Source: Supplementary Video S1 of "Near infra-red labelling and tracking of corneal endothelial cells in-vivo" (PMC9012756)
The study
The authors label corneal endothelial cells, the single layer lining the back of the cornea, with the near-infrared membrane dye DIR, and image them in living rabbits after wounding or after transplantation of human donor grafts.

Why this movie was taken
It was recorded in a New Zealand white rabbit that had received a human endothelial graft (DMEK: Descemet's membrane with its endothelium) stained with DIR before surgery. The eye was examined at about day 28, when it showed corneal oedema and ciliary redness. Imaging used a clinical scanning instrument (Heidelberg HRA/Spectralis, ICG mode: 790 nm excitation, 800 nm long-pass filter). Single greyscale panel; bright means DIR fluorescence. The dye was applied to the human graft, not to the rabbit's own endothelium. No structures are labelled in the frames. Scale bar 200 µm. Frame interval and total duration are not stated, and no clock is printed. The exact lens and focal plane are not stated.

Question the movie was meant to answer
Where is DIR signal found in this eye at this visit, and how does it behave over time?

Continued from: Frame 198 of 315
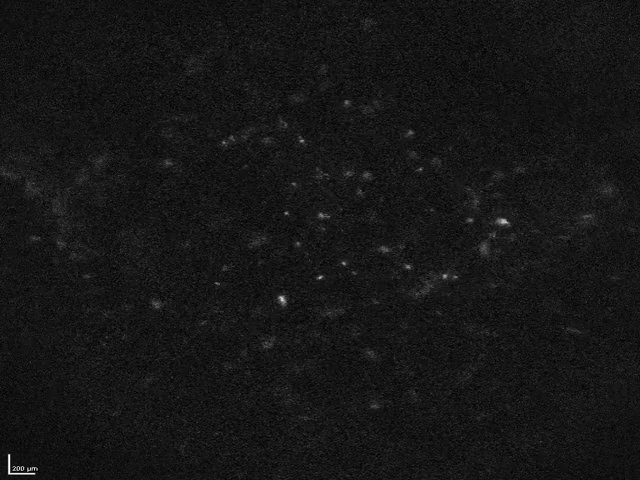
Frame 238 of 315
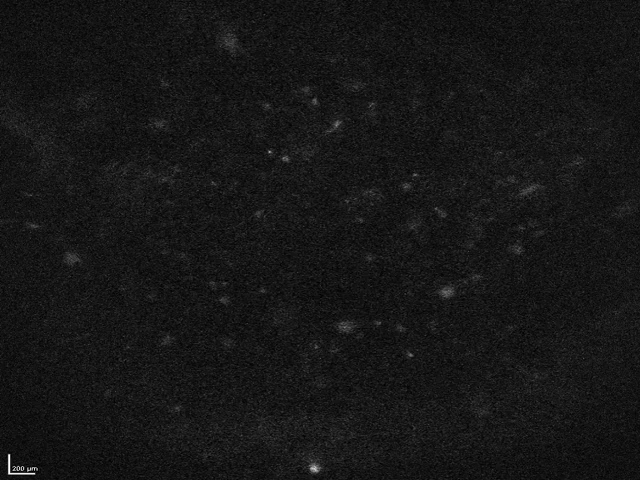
The aqueous is still sorting DIR-bearing bodies by speed, between an abrupt eye movement early on and a slow one late, both of which carry the field against the drift. In the quieter middle period, an upstream particle advances about 280 µm while the one ahead of it scarcely moves. Their gap shrinks from roughly 400 to 150 µm, and they end as one elongated shape, more likely overlap than fusion. Several far-side bodies also advance about 250-300 µm, but central and flank points move little, so these are probably attached or in slow fluid near a surface.

The previously brightest body, if tracked correctly, now moves mainly with the eye and fades. A central haze sharpens briefly and then spreads into a loose patch, while hazy far-side bodies become more compact. Changing focus explains these opposite changes better than dye loss or dispersal.

The late movement is a gradual slide over about ten frames, reaching roughly 220 µm for the slowest bodies, while drifting ones are carried back less. It probably brought the bright far-side body into view, so that body is not evidence of new shedding. No endothelial mosaic emerges.

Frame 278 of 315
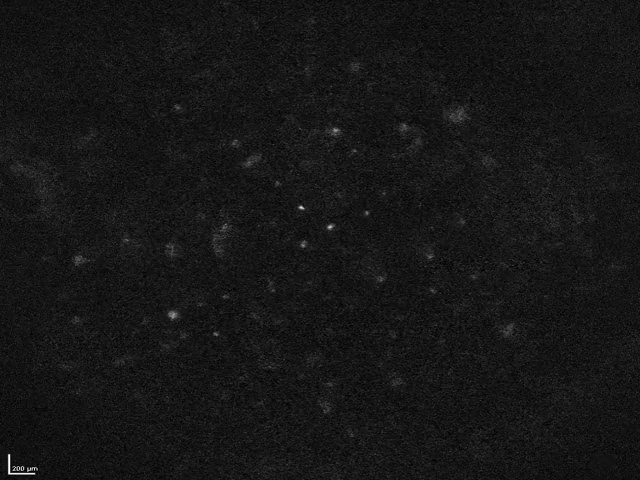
The aqueous is carrying DIR-bearing bodies along curving paths, as though its flow slows and turns near the far side. Between an early gradual outward eye movement and a later, larger jump in the drift direction, three bodies near the far-side periphery stay exactly in place, so the eye is still. Against them, a hazy upstream body on one flank advances about 600 µm and a central pair about 230-250 µm. Two bodies nearer the far side make at most about 50 µm of downstream progress but slide some 200-290 µm sideways while sharpening, and others nearby turn the same way. Eye rotation would carry all of them alike, so this fits a circulating convective loop, perhaps turning in depth too, though its full return path is not seen.

The brightest far-side body stays fixed beside the faint peripheral band, so it is probably attached or settled there. The later eye movement, about 450 µm, evidently carries it out of view; it has not been cleared.

The crisp central points now visible include that upstream pair, its spacing intact and sharpened by focus. Their drift past the fixed bodies shows suspended material, alive or dead, and is not evidence of surviving endothelium.

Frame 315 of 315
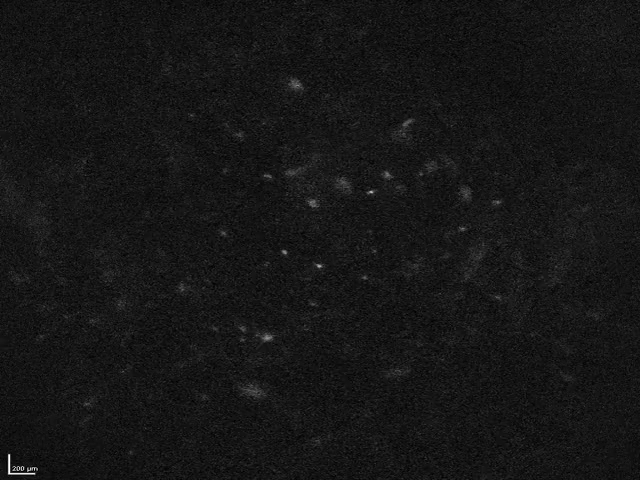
The aqueous is still shearing the DIR-bearing material apart as the recording ends. An early eye jump carries the faint peripheral tissue and the bodies together, by roughly 200 µm. After it the crisp central pair hardly drifts (about 20-60 µm), two upstream bodies advance a few hundred µm, and a hazy far-side body advances more than 500 µm. Peripheral tissue is too dim later to exclude smaller eye movements, but these would not produce such unequal speeds.

That hazy body began as one elongated shape. A compact point within it lags steadily, opening a gap of about 450 µm, so it was at least two bodies overlapping at different depths.

The central pair blurs and then sharpens near the same place with its spacing kept. It drifted freely earlier, so it has probably passed into slow fluid or become weakly held against a surface.

Throughout, DIR appears in drifting bodies and in one fixed, sharply bordered speckled layer, without a resolved endothelial mosaic. That layer could be remaining graft, and the loose material fits a damaged or rejecting one, but neither graft-cell death nor survival is shown.

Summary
Corneal endothelium keeps the cornea clear by limiting aqueous leak and pumping fluid out. In this oedematous, inflamed eye, that function is probably failing, perhaps through rejection, but the movie measures neither pumping nor immune attack. At frame 1, DIR appears as scattered bodies. By frame 38 many drift past nearly still peripheral tissue, so the aqueous humour is carrying them. Around frames 50-75 focus reaches another layer, where nearly every point is motionless and a field of fixed speckle and haze ends at a sharp, curved border. As focus leaves that layer the drift is fastest (about 35 µm per frame at 83-88), then slower farther away (about 18 at 93-102). Bodies pass one another at frames 104-154, which also suggests flow that varies with depth, probably thermal convection. Eye movements shift tissue and bodies together at frames 103-108, 143-147 and 153-158, and interrupt the drift again near 168, 180, 200, 229-247, 270 and 285. Some paths curve by frame 278, and unequal drift continues to 315. Spots sharpen and fade as depth changes, so brightness does not track shedding or cell death. Frame numbers are the only clock, and every sixth frame repeats the one before, so true speeds are unknown.

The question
The movie answers this partly. It shows clearly that much of the DIR signal is in discrete bodies suspended in the anterior chamber: they move relative to peripheral tissue and at different speeds (frames 38, 114, 132-154, 157-198). The rest is fixed in one layer (frames 50-75), probably the posterior cornea, because sharpness sweeps across it as across a dome. Its speckle recurs in the same pattern and its border stays put, so it is real attached material and could be graft with a bare area beyond its edge. The radial peripheral tissue at frame 108 looks like iris, and its signal could be autofluorescence or reflection. No endothelial mosaic appears in any frame, but the recording may be too coarse to resolve one. The movie cannot identify the bodies as living cells, debris or immune cells, or show when they left the graft.

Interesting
First, drift speed falls to zero at the fixed layer, differs between neighbours, and some paths curve (frames 80-102, 132-198, 247-267). This could be a convective loop spreading graft material through the chamber; a model of an upright eye predicts descent along the cornea and ascent along the iris (PMC5260046). I am confident of the unequal speeds, less so of convection, and no return flow is seen. Depth-resolved OCT tracking, with the corneal surface warmed or head position changed, would separate convection from settling.

Second, some bodies exceed one endothelial cell, and some resolve into clusters (frames 50, 146, 157). They could be graft-cell clumps, fibrin-bound debris or dye-loaded macrophages; a related dye, DiI, passes to host cells and labels dead ones (PMC10353338). Blur also enlarges them, so confidence is low. An aqueous sample stained for human antigen, rabbit leukocyte markers and viability would identify them.

Third, the fixed, bordered field (frames 50-75) could be surviving graft, bare graft membrane carrying debris, or keratic precipitates on host cornea. I am confident that it is stationary and has an edge, but unsure what it is. OCT of the graft edge, in-vivo confocal microscopy and later histology for human nuclei and rabbit immune cells could distinguish these.

